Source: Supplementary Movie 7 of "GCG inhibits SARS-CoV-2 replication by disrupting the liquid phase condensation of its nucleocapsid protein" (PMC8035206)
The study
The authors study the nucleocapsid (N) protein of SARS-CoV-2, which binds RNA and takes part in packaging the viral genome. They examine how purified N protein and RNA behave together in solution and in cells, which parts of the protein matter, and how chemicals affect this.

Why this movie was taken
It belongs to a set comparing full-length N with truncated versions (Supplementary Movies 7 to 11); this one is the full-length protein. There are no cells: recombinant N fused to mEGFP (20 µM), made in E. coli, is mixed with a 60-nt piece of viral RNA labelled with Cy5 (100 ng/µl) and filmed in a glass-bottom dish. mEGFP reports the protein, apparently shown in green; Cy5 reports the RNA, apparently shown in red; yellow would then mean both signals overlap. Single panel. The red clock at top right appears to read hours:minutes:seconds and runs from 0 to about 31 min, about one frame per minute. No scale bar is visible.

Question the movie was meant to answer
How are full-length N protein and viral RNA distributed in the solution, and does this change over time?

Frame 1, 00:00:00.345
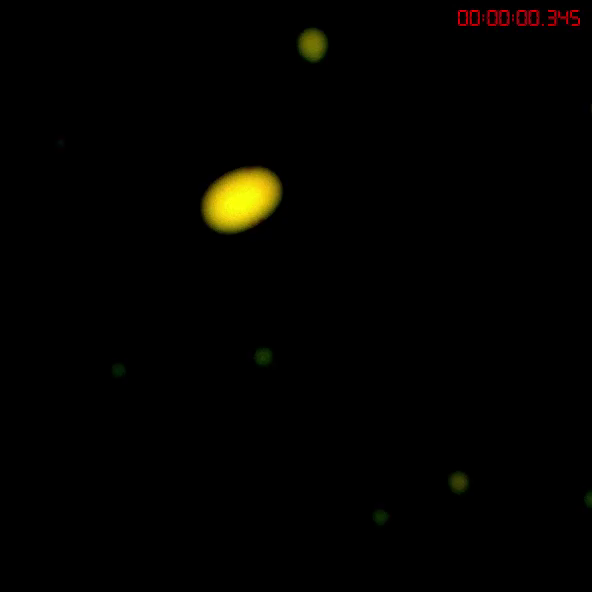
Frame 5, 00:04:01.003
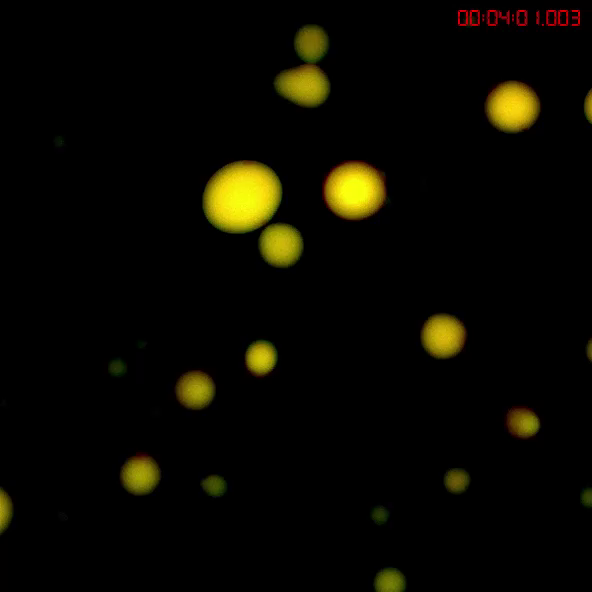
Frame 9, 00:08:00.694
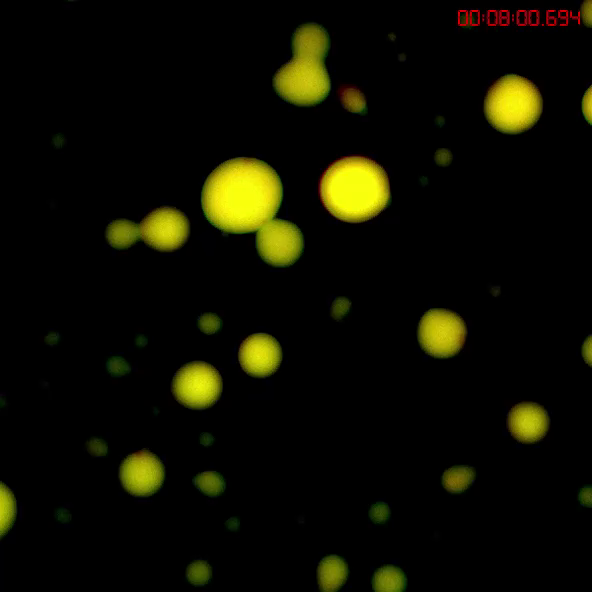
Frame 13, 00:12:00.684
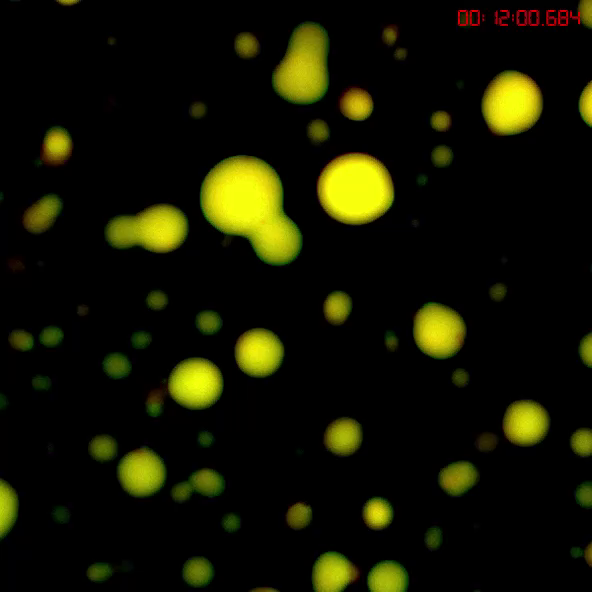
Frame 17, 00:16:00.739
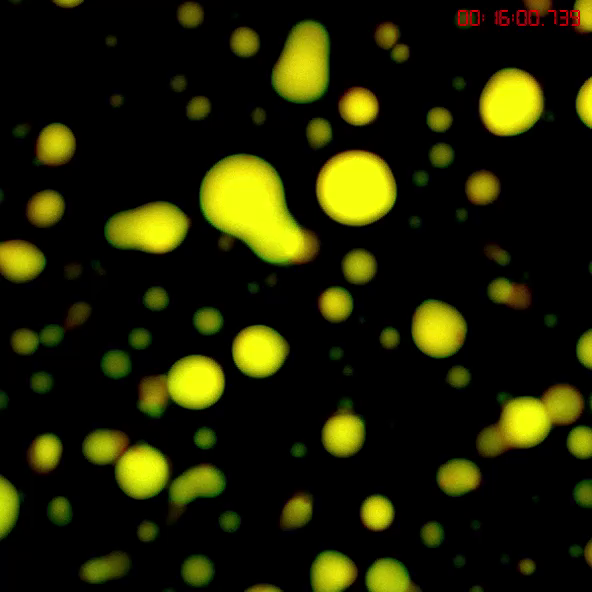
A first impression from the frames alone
Shape relaxation is not ordered by size: the biggest oval rounds quickly at the start, while a much smaller late body stays elongated for about 15 min. In frames 1-5 the largest droplet goes from clearly oval to nearly round in four minutes. The small body near the lower-left edge is elongated from about frame 15-16 and is still an ellipse in frame 32, although it is much shorter than the early oval. The left-hand pair, also smaller than the large body, loses its waist by about 14 min and then stays oblong for 17 min. For a simple liquid of fixed viscosity and surface tension, relaxation time scales with size, so the small body should have rounded first. This weakens the earlier reading that size alone explains slow rounding. Inference: either the N-RNA material became more viscous within tens of minutes, or contact with the glass pinned the later bodies. The early oval also widened, so part of its rounding may be spreading or added condensate.

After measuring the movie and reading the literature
Virus protein–RNA droplets round more slowly with time
In two recordings of coronavirus nucleocapsid protein mixed with a short RNA, droplets that became elongated early mostly rounded within minutes, while similar-sized ones first tracked as elongated 20 minutes or more into filming rounded far more slowly; why they slow was not tested.

The tests that would tell stiffening from surface effects (fusing size-matched droplets away from glass at known ages, passivated glass, z-stacks, FRAP against age) cannot be run on these movies. What follows establishes a slowing, not its cause.

Two touching drops of a simple liquid should become one round drop, small pairs first. In Movie 7 this order fails. The large oval goes from aspect ratio 1.49 to 1.12 in seven minutes; the small body, built by several landings, still measures 1.57 at the end. Aspect ratio flatters a growing drop, so I used length minus width. The oval falls from 24 to 9 pixels; the small body goes only from 19.3 to 18.4 in 14 minutes, or 25 to 20 at a lower threshold. The left pair slows but keeps relaxing.

Tracking all elongated bodies gives a modest trend in Movie 7 (n=16, rho 0.50, p 0.049) and a strong one in Movie 1, another recording of the same mixture (n=28, rho 0.81). There the median rate falls from 0.46 to 0.11 to 0.03 per minute at equal median diameter (9, 11 and 8 bodies). Size alone is therefore not the answer.

Several results weaken this. The Movie 7 red channel is not significant; the Movie 1 green channel loses its partial correlation. Neck filling depends on threshold and reverses at the highest one in Movie 7. Movies 12 and 13, with less RNA, show no trend in 8 and 6 bodies, and one pair in Movie 13 is stuck from frame 3. Tracks were not curated by hand: among five late examples shown, one is not an elongated body and two may be overlaps.

Stiffening and glass pinning both fit. Bodies at freshly occupied sites also slow (n=15 and 9), which favours stiffening, but only two per movie are late, one doubtful, and late bodies mostly sit on old sites. In Movie 7 the bodies widen rather than shorten, which favours pinning. I lean slightly to stiffening, 0.45 against 0.35. Movie 2 fuses much faster at an unknown age.

The paper prints these frames (Figs 1c, 3g) but plots only partitioning, and the passages read do not discuss ageing; supplementary pages were searched as text, not viewed. The nearest opened paper, PMC8553124, pools fusion times from 5-25 minutes; PMC7820290 reports slow, viscous fusion. What is left is a falling rate over recording time with a short RNA, an instance of familiar condensate ageing or of surface arrest.

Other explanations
(1) Pinning or a coating building up on the glass (0.35). For: the Movie 7 left pair and large oval round by widening without lasting shortening; Movie 1 length ratio goes 0.88, 0.95, 1.03 by epoch; methods mention only glass-bottom dishes. Against: early Movie 1 bodies shorten on glass, and fresh sites also slow, though on few late cases. A whole-surface coating is not excluded.
(2) Growth and halo brightening (0.1 as cause of the contrast). It explains much of the small body's AR fall; for the oval, uniform growth would leave AR about 1.41, not 1.12 (arithmetic on).
(3) Repeated landings re-elongating late bodies (0.15 contribution). One probable at frame 23; the Movie 1 trend survives an area-gain limit; untestable in Movie 7.
(4) Overlapping drops that never merged, crowding, or faulty late outlines (0.15 contribution). Single plane; tracks were not hand-curated. Of 5 late Movie 1 examples shown, one (846,67) is not an elongated body and two (84,726; 894,350) could be overlaps.
(5) Size alone: not supported. Rate against diameter is near zero at half-max in both movies; one setting (Movie 1, 35% outline) gives rho 0.36, p 0.033, larger being slower, but time still holds there (partial 0.69).
(6) Clock is not age since mixing. Movie 2 (clock about 1-2 min) goes from 790x391 to 568x472 px in 65 s at near-constant area, much faster; its age and preparation are unknown.

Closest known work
Nearest, opened: PMC8553124: N-polyC fusion time from condensates settling 5-25 min after mixing, pooled; N with long viral RNA is solid-like and does not change shape over 24 h. Same: shape relaxation as readout, liquid-to-solid range. Differs: contrast is by RNA, no rate against age in the passages read.
PMC7820290 (opened): N-RNA droplets fuse slowly and are viscous; phosphomimetic fuses faster at 30 min. No age series in passages read.
PMC12381204 (opened): FRAP and bead tracking from 1 h; unphosphorylated N recovers more slowly. No age series in passages read.
PMC11180338 (opened): cites gel-like unphosphorylated droplets; images at 2 h.
PMC8514506 (abstract only): condensates are viscoelastic, so fusion time need not follow viscosity over tension alone.
What is left as new: a relaxation rate that falls with recording time for N with a 60-nt RNA, in two movies. Ageing of condensates in general is long known (general knowledge).

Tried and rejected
AR alone: dropped as sole measure, since uniform growth lowers it. Neck filling as independent proof: rejected. Movie 1 filled within 3 min 71%, 42%, 12% (n=7, 19, 17; rho -0.45, p 0.003) at threshold 70, but rho -0.15, p 0.40 at 110; Movie 7 rho -0.37 (p 0.04), -0.38 (p 0.06), and reversed, +0.46 (p 0.09), at 110. Site age as sole cause: adds little beyond time (0.14, p 0.45 Movie 1; 0.23, p 0.41 Movie 7), except Movie 7 at 65% outline (0.59, p 0.046). Micrometre conversion: scale bars too coarse. Movies 12, 13 as ageing tests: too few bodies. Movie 10 as a control: empty. A script failed and was rerun.

